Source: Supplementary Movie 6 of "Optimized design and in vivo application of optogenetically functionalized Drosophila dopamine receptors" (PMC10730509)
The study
The authors build light-activated versions of two Drosophila dopamine receptors and test their signalling in cultured cells and in living flies and larvae, including in the Kenyon cells of the mushroom body, the insect learning centre.

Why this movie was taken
It is the positive control for cAMP imaging. Kenyon cells of a partially dissected, live third-instar larval brain express bPAC, a blue-light-activated adenylate cyclase, and the fluorescent cAMP reporter Gflamp1 (H24-Gal4>UAS-bPAC,UAS-Gflamp1). Gflamp1 gets brighter when cAMP rises; intensity appears as a heat-map colour scale (dark blue low, yellow-white high). Single panel, confocal, covering the mushroom body soma and medial lobe region. According to the methods, recording is at 7.5 frames/s, 600 frames, with a 10 s pulse of 470 nm light after about 100 baseline frames (about 13 s). The printed clock, apparently in seconds, runs from 0.00 to 77.74. The length of the scale bar is not stated.

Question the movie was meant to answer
Does the cAMP reporter signal change in the soma and medial lobe regions around the blue-light pulse, and if so where, when and for how long?

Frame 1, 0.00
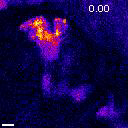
The Kenyon cells are at rest, before any light pulse, with their cAMP reporter showing only its baseline glow. These intrinsic neurons of the larval mushroom body keep their cell bodies in a cluster and send axons down a narrow peduncle into the lobes, where dopamine neurons deliver reward or punishment signals. Dopamine receptors normally tune adenylate cyclase through G proteins, and the resulting cAMP, acting largely through PKA, changes synaptic strength during learning. Here bPAC bypasses the receptors: blue light makes it convert ATP directly into cAMP, testing whether Gflamp1 can report a rise in somata and lobes.

At 0.00 the soma cluster gives the strongest signal, uneven between its parts, and tapers through a dimmer zone, probably the calyx or start of the peduncle. The peduncle is barely visible in this optical plane, while the lobes reappear more faintly, with one patch extending toward what is probably the midline. A separate patch beyond it may belong to the opposite mushroom body. Because Gflamp1 is read by intensity alone, the brighter somata may simply hold more reporter or lie better in focus; this does not show higher cAMP there. Some dark bPAC activity, or activation by the imaging light, could also raise the baseline.

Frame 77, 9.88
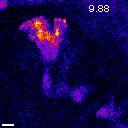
The Kenyon cells are still in the pre-pulse period, and their cAMP shows no rise. Gflamp1 in the somata drifts down slowly instead, by about 3–5% over these ten seconds, while the tapering zone and the lobes stay within their flicker. The same groups of somata remain brightest.

So small and steady a drift is most simply read as mild bleaching of the reporter by the imaging light, although a slow fall in cAMP would look the same. Otherwise synthesis and breakdown are probably balanced. In fly Kenyon cells, other work assigns much of this to the Rutabaga adenylate cyclase and the Dunce phosphodiesterase.

The absence of a rise matters for the control: if the imaging light were strongly driving bPAC, cAMP should climb during these ten seconds, and neither somata nor lobes brighten. It does not exclude a constant low level of bPAC activity, which is known in the dark (PMC8522238), offset by phosphodiesterases. No spontaneous transient stands out in either region, so the pulse due at about 13 s can be judged against a gently sloping reference.

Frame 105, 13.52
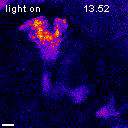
The Kenyon cells have not visibly raised their cAMP, although the "light on" label has been present since 12.87, 0.65 s before this moment. Gflamp1 in the somata continues its slow pre-pulse drift, and the tapering zone and lobes stay within the baseline flicker.

Two readings remain open. If the light is already reaching the tissue, bPAC's flavin-binding BLUF domain should have switched on its cyclase, but cAMP must still build up against phosphodiesterases and buffering by PKA before enough reporter binds it. In cultured neurons, currents through a cAMP-gated channel peaked about 1.2 s after a brief flash on bPAC (PMC8522238), so a silent 0.65 s is possible but does not leave much room. Alternatively, the label runs slightly ahead of the light, and the pulse has not begun.

The flat signal therefore measures neither a response lag nor the effect of the light on the reporter: 470 nm light could excite Gflamp1 directly or leak into the detector, and that test needs a moment when the light is certainly on.

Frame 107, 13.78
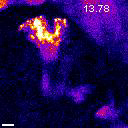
The Kenyon cells now hold far more cAMP, as far as Gflamp1 shows: on the display scale the somata jump by about 65%, the tapering zone by about 27%, the patch possibly belonging to the opposite mushroom body by about 35%, and the nearer medial lobe and upright lobe patch by 15–20%. The lobe changes are small but well beyond their flicker. Active bPAC, a soluble enzyme, would raise cAMP throughout soma and axon in this way.

The change happens partway through the scan at 13.65, at a sharp bright line. Somata above the line are still at baseline, while those below are already as bright as at 13.78. This seam, with the "light on" label now gone, suggests that imaging paused during the 10 s pulse and the clock skipped it, hiding the true rise.

Tissue beyond the cluster more than doubles in brightness too, yet the dark neuropil between somata and lobes does not brighten, so stray light over the whole field is unlikely. A focus shift could contribute to the brightening of that tissue. The brightest somata reach the top of the scale, so their gain is underestimated, and the soma–lobe difference could reflect reporter amount or focus rather than cAMP. A slow decline would favour cAMP being cleared by phosphodiesterases.

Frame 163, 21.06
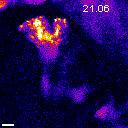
The Kenyon cells still hold raised cAMP, but the level is falling everywhere it rose. Gflamp1 in the somata loses about 12% between shortly after 13.78 and 21.06, roughly 2% per second, with the brightest areas shrinking and the cluster still strongly lit. The tapering zone and both lobe patches lose about 5–6%, which in the nearer medial lobe is already about two-fifths of its small gain.

Signal that outlasts the light by seconds argues against direct excitation of the reporter by the 470 nm pulse, which should stop at once. From other work, bPAC's activity decays in the dark with a time constant of about 10 s (PMC8522238), so leftover synthesis probably opposes phosphodiesterases such as Dunce, slowing the fall. Gflamp1 releases cAMP with a half-time near 0.1 s (PMC9468011), so the reporter itself adds little delay.

The decline fits cAMP clearance, but tissue outside the cluster dims by about 16%, so the fade is not confined to the Kenyon cells; the slow bleaching seen before the pulse, at well under 1% per second, can explain only a small part of it. The soma–lobe difference still cannot be read as a difference in clearance rate, because soma and lobe differ in reporter signal and focus.

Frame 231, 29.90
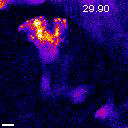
The Kenyon cells go on clearing cAMP, with no second surge. Gflamp1 in the somata loses a further 11% from 21.06 to 29.90, about 1.3% per second, slower than just after the pulse. The brightest core contracts into smaller patches but keeps its pattern, so cells probably dim together. The tapering zone and the medial and upright lobe patches fall by about 6–8%. The nearer lobes are thereby back at about their pre-pulse brightness, while the somata, the tapering zone and the patch possibly belonging to the opposite mushroom body are still raised. No brightening travels from somata toward lobes, so the frames give no sign of cAMP spreading down the axons.

About 16 s after the apparent end of the pulse, most bPAC has probably returned to its dark state, leaving phosphodiesterases to drive the fall. The early return of the nearer lobes could mean faster clearance in thin axons, but their gain was small to begin with.

Bleaching adds something: the pre-pulse drift of the somata, if continued, would account for roughly a quarter to a third of this loss. Tissue outside the cluster dims by nearly a fifth, so some shared cause remains possible.

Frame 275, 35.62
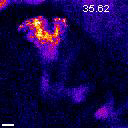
The Kenyon cells have not levelled off: Gflamp1 in the somata loses another 9% or so in these six seconds, and remains about 10–15% above its pre-pulse level at 35.62. That fits phosphodiesterases still removing excess cAMP, with PKA releasing bound cAMP and a trace of bPAC activity perhaps stretching the process.

Part of the loss is sharper than the decline around it. At about 33–34 s the somata, the tapering zone, the patch possibly belonging to the opposite mushroom body and most clearly the upright lobe patch dim together within a second or two, as the tissue makes a small shift. A slight change of focus explains so simultaneous a step better than a sudden burst of cAMP breakdown.

The nearer medial lobe and the upright lobe patch now lie slightly below their pre-pulse brightness and the tapering zone is back near it, whereas the opposite patch, like the somata, is still raised. Because the movement comes just here, the moment at which lobe cAMP truly reached rest cannot be fixed. The same groups of somata remain brightest, so stable differences in reporter amount or focus probably set this pattern.

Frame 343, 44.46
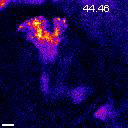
The Kenyon cells keep losing reporter signal steadily: over these nine seconds Gflamp1 in the somata falls by about 9%, near 1% per second, with the bright core thinning, the cells around its edge dimming, and no step or rebound. By 44.46 the somata have come back to about the brightness they had at the start of the movie, some 30 s after the apparent end of the pulse. Only a few per cent separate them from their level just before the pulse.

Little bPAC should remain active by now, so the fall probably reflects phosphodiesterases working on a small remaining excess while PKA releases bound cAMP. Reaching the starting brightness is not proof of reaching resting cAMP: if reporter has bleached meanwhile, as the pre-pulse drift suggests, cAMP could still be somewhat raised.

The nearer medial lobe dims by about 4%, and the tapering zone by about 6%; both now sit below their pre-pulse brightness. The patch possibly belonging to the opposite mushroom body is still slightly above it. Tissue beside the mushroom body fades by about 16%, faster than the somata, so the fade cannot be assigned to Kenyon cell cAMP alone.

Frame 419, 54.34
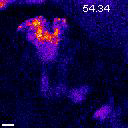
The Kenyon cells pass below their starting brightness: Gflamp1 in the somata loses about 12% over these ten seconds, crosses its pre-pulse level at about 45–49 s, and by 54.34 is about 7–12% dimmer than before the pulse. The brightest core thins and loses peak signal, while its arrangement among the cells stays the same, and no rebound suggests renewed cAMP synthesis.

Some 40 s after the apparent end of the pulse, leftover bPAC activity is an unlikely source, judging from its known dark decay. A fall through the starting level also cannot be only the removal of pulse-made cAMP, unless breakdown overshoots rest. Bleaching is the simpler addition, since the somata were already drifting down before the pulse, and the tissue is also sliding slowly sideways, which may carry cells out of focus. Some excess cAMP could persist beneath this loss of reporter signal.

The patch possibly belonging to the opposite mushroom body dims by about 7% and reaches its pre-pulse level near 50 s. The tapering zone loses about 9% and the nearer medial lobe about 5%. The shared slow fade gives no evidence of region-specific clearance.

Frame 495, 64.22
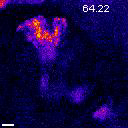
The Kenyon cells continue to dim at an almost unchanged pace: Gflamp1 in the somata loses another 12% or so over these ten seconds and at 64.22 lies about a fifth below its pre-pulse level. The loss is gradual and well beyond the flicker, and the same groups of cells stay brightest. The tapering zone and the patch possibly belonging to the opposite mushroom body also fall by several per cent, the latter less once its sideways slide is allowed for. The nearer medial lobe is almost steady.

About 50 s after the apparent end of the pulse, with the somata well below where they began, falling cAMP is no longer the simplest reading. Bleaching, together with a slow drift of the tissue that softens the soma pattern, probably contributes much of it. Continuing the gentle pre-pulse slope would by itself bring the somata to about their present brightness, so the pulse-made cAMP may be fully cleared by now.

An undershoot remains possible: in other cells PKA can stimulate cAMP phosphodiesterases and push cAMP below rest. A fading intensity signal cannot separate that from lost reporter.

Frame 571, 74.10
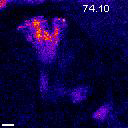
The Kenyon cell bodies are still losing reporter signal, about 10% over these ten seconds, whereas the lobes have almost levelled off. The nearer medial lobe, the upright lobe patch, the tapering zone and the patch possibly belonging to the opposite mushroom body each change by about 3% or less. Gflamp1 in the somata keeps its pattern of brightest cells while the bright core thins.

No late rebound appears about 60 s after the apparent end of the pulse, so nothing suggests renewed cyclase activity. The continuing soma loss, at about 1% per second, is faster than the drift seen before the pulse. Bleaching alone may therefore not explain it; focus is probably changing too, since the tissue has kept sliding sideways and the somata have lost sharpness, and a real fall of cAMP below rest stays possible.

Near its close, the movie supports a response in both regions. The somata gained most and took about 30 s to return to their starting brightness; the nearer medial lobe gained less and returned within roughly 16 s. That course fits bPAC-made cAMP being cleared by phosphodiesterases, but the later fall below the starting level in both regions does not measure cAMP cleanly.

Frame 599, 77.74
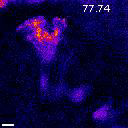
The Kenyon cell bodies fade slightly further over these last 3.6 s, by about 3–4%, in line with the slope of the preceding interval, while the tapering zone and the nearer lobes hold level within their flicker. No new plateau in soma signal is reached. About 64 s after the apparent end of the pulse, the somata are nearly 30% dimmer than just before it and the nearer medial lobe more than a tenth dimmer, so the ending brightness is not a measure of resting cAMP: bleaching and slow drift of the tissue have probably lowered it.

For the control, bPAC and Gflamp1 appear to work together in these cells. The somata responded strongly, and the lobes, though faint, responded too, with a gain about a quarter as large in the nearer medial lobe and about half as large in the patch possibly belonging to the opposite mushroom body. Little reporter in thin axons, poor focus or a smaller cAMP rise could each explain the weaker lobe response, and intensity alone cannot separate these. The onset during the pulse is hidden, and when cAMP reached its original resting level remains unproven.

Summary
Kenyon cells set cAMP by balancing adenylate cyclases against phosphodiesterases; dopamine receptors normally tune this balance. Here light-activated bPAC adds synthesis directly, and Gflamp1 reports the result. From 0.00 to 13.52 the somata only drifted down by about 6%, and the lobes stayed nearly level. At 13.65 a scan seam separated baseline from bright somata, and by 13.78 the whole cluster was about 65% brighter on the display scale, with smaller gains in the tapering zone and lobes. Recording probably paused during the pulse, so the rise itself is hidden.

The somata then faded without a plateau, at about 2% per second at first and a little over 1% per second later, passing their starting level at about 45–49 s. Phosphodiesterases clearing cAMP as bPAC switched off (time constant about 10 s in the dark, PMC8522238) would explain the early fade. By 77.74 the somata were nearly 30% below their pre-pulse level, so the late fade is not simply remaining excess cAMP. A small tissue shift at 33–34 s and a slow sideways drift afterwards also lowered the signal.

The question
Yes for both regions, with hidden onset. Somata: a jump of about 65% is present when recording apparently resumes at 13.65–13.78, and starting brightness is regained about 30–35 s later. If the pre-pulse drift continued throughout, the response lasted longer, perhaps 50 s. Nearer medial lobe: a jump of about 17%, small but far outside its flicker, back to starting brightness near 30 s, about 16 s after recording resumed. The patch possibly belonging to the opposite lobe rose by about 35% and took until about 50 s. These are display-scale values, not calibrated ΔF/F, and the brightest somata reached the top of the scale. Onset and rise time are not shown. Tissue outside the cluster also brightened, so not all of the signal can be assigned to Kenyon cell cAMP.

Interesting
First, the somata finish dimmer than they began. Supplementary Movie 7, with optoDop1R1V2 in place of bPAC, also ends about 15% below its start in the somata, so loss of reporter signal is likely a shared part; drift and focus add to it here. PKA-stimulated phosphodiesterase could push cAMP below rest, but confidence in that is low. Repeat without bPAC, with a cAMP-insensitive Gflamp1, and with phosphodiesterase inhibited.

Second, the somata gain most here, whereas in Supplementary Movie 7 the lobes gain about 30% and the somata about 10%. A soluble cyclase may fill the soma while a receptor acts mainly in axons, but these are two different preparations. Moderate confidence in the contrast, low in its cause; image soma and lobes in volume with a cAMP-independent marker, then apply forskolin to test the reporter's range in each.

Third, tissue beyond the mushroom body more than doubles in brightness at 13.78 and fades faster than the somata, back to its starting level by about 60 s, while the neuropil between somata and lobes does not brighten. In Supplementary Movie 7 the tissue beside the mushroom body shows no such jump, which weakens, without excluding, a direct effect of the light. Transgene expression outside the Kenyon cells or a focus shift remain possible. The brightening is certain, its cause is not; map H24-Gal4 expression and give the same pulse to brains without bPAC, and without Gflamp1.

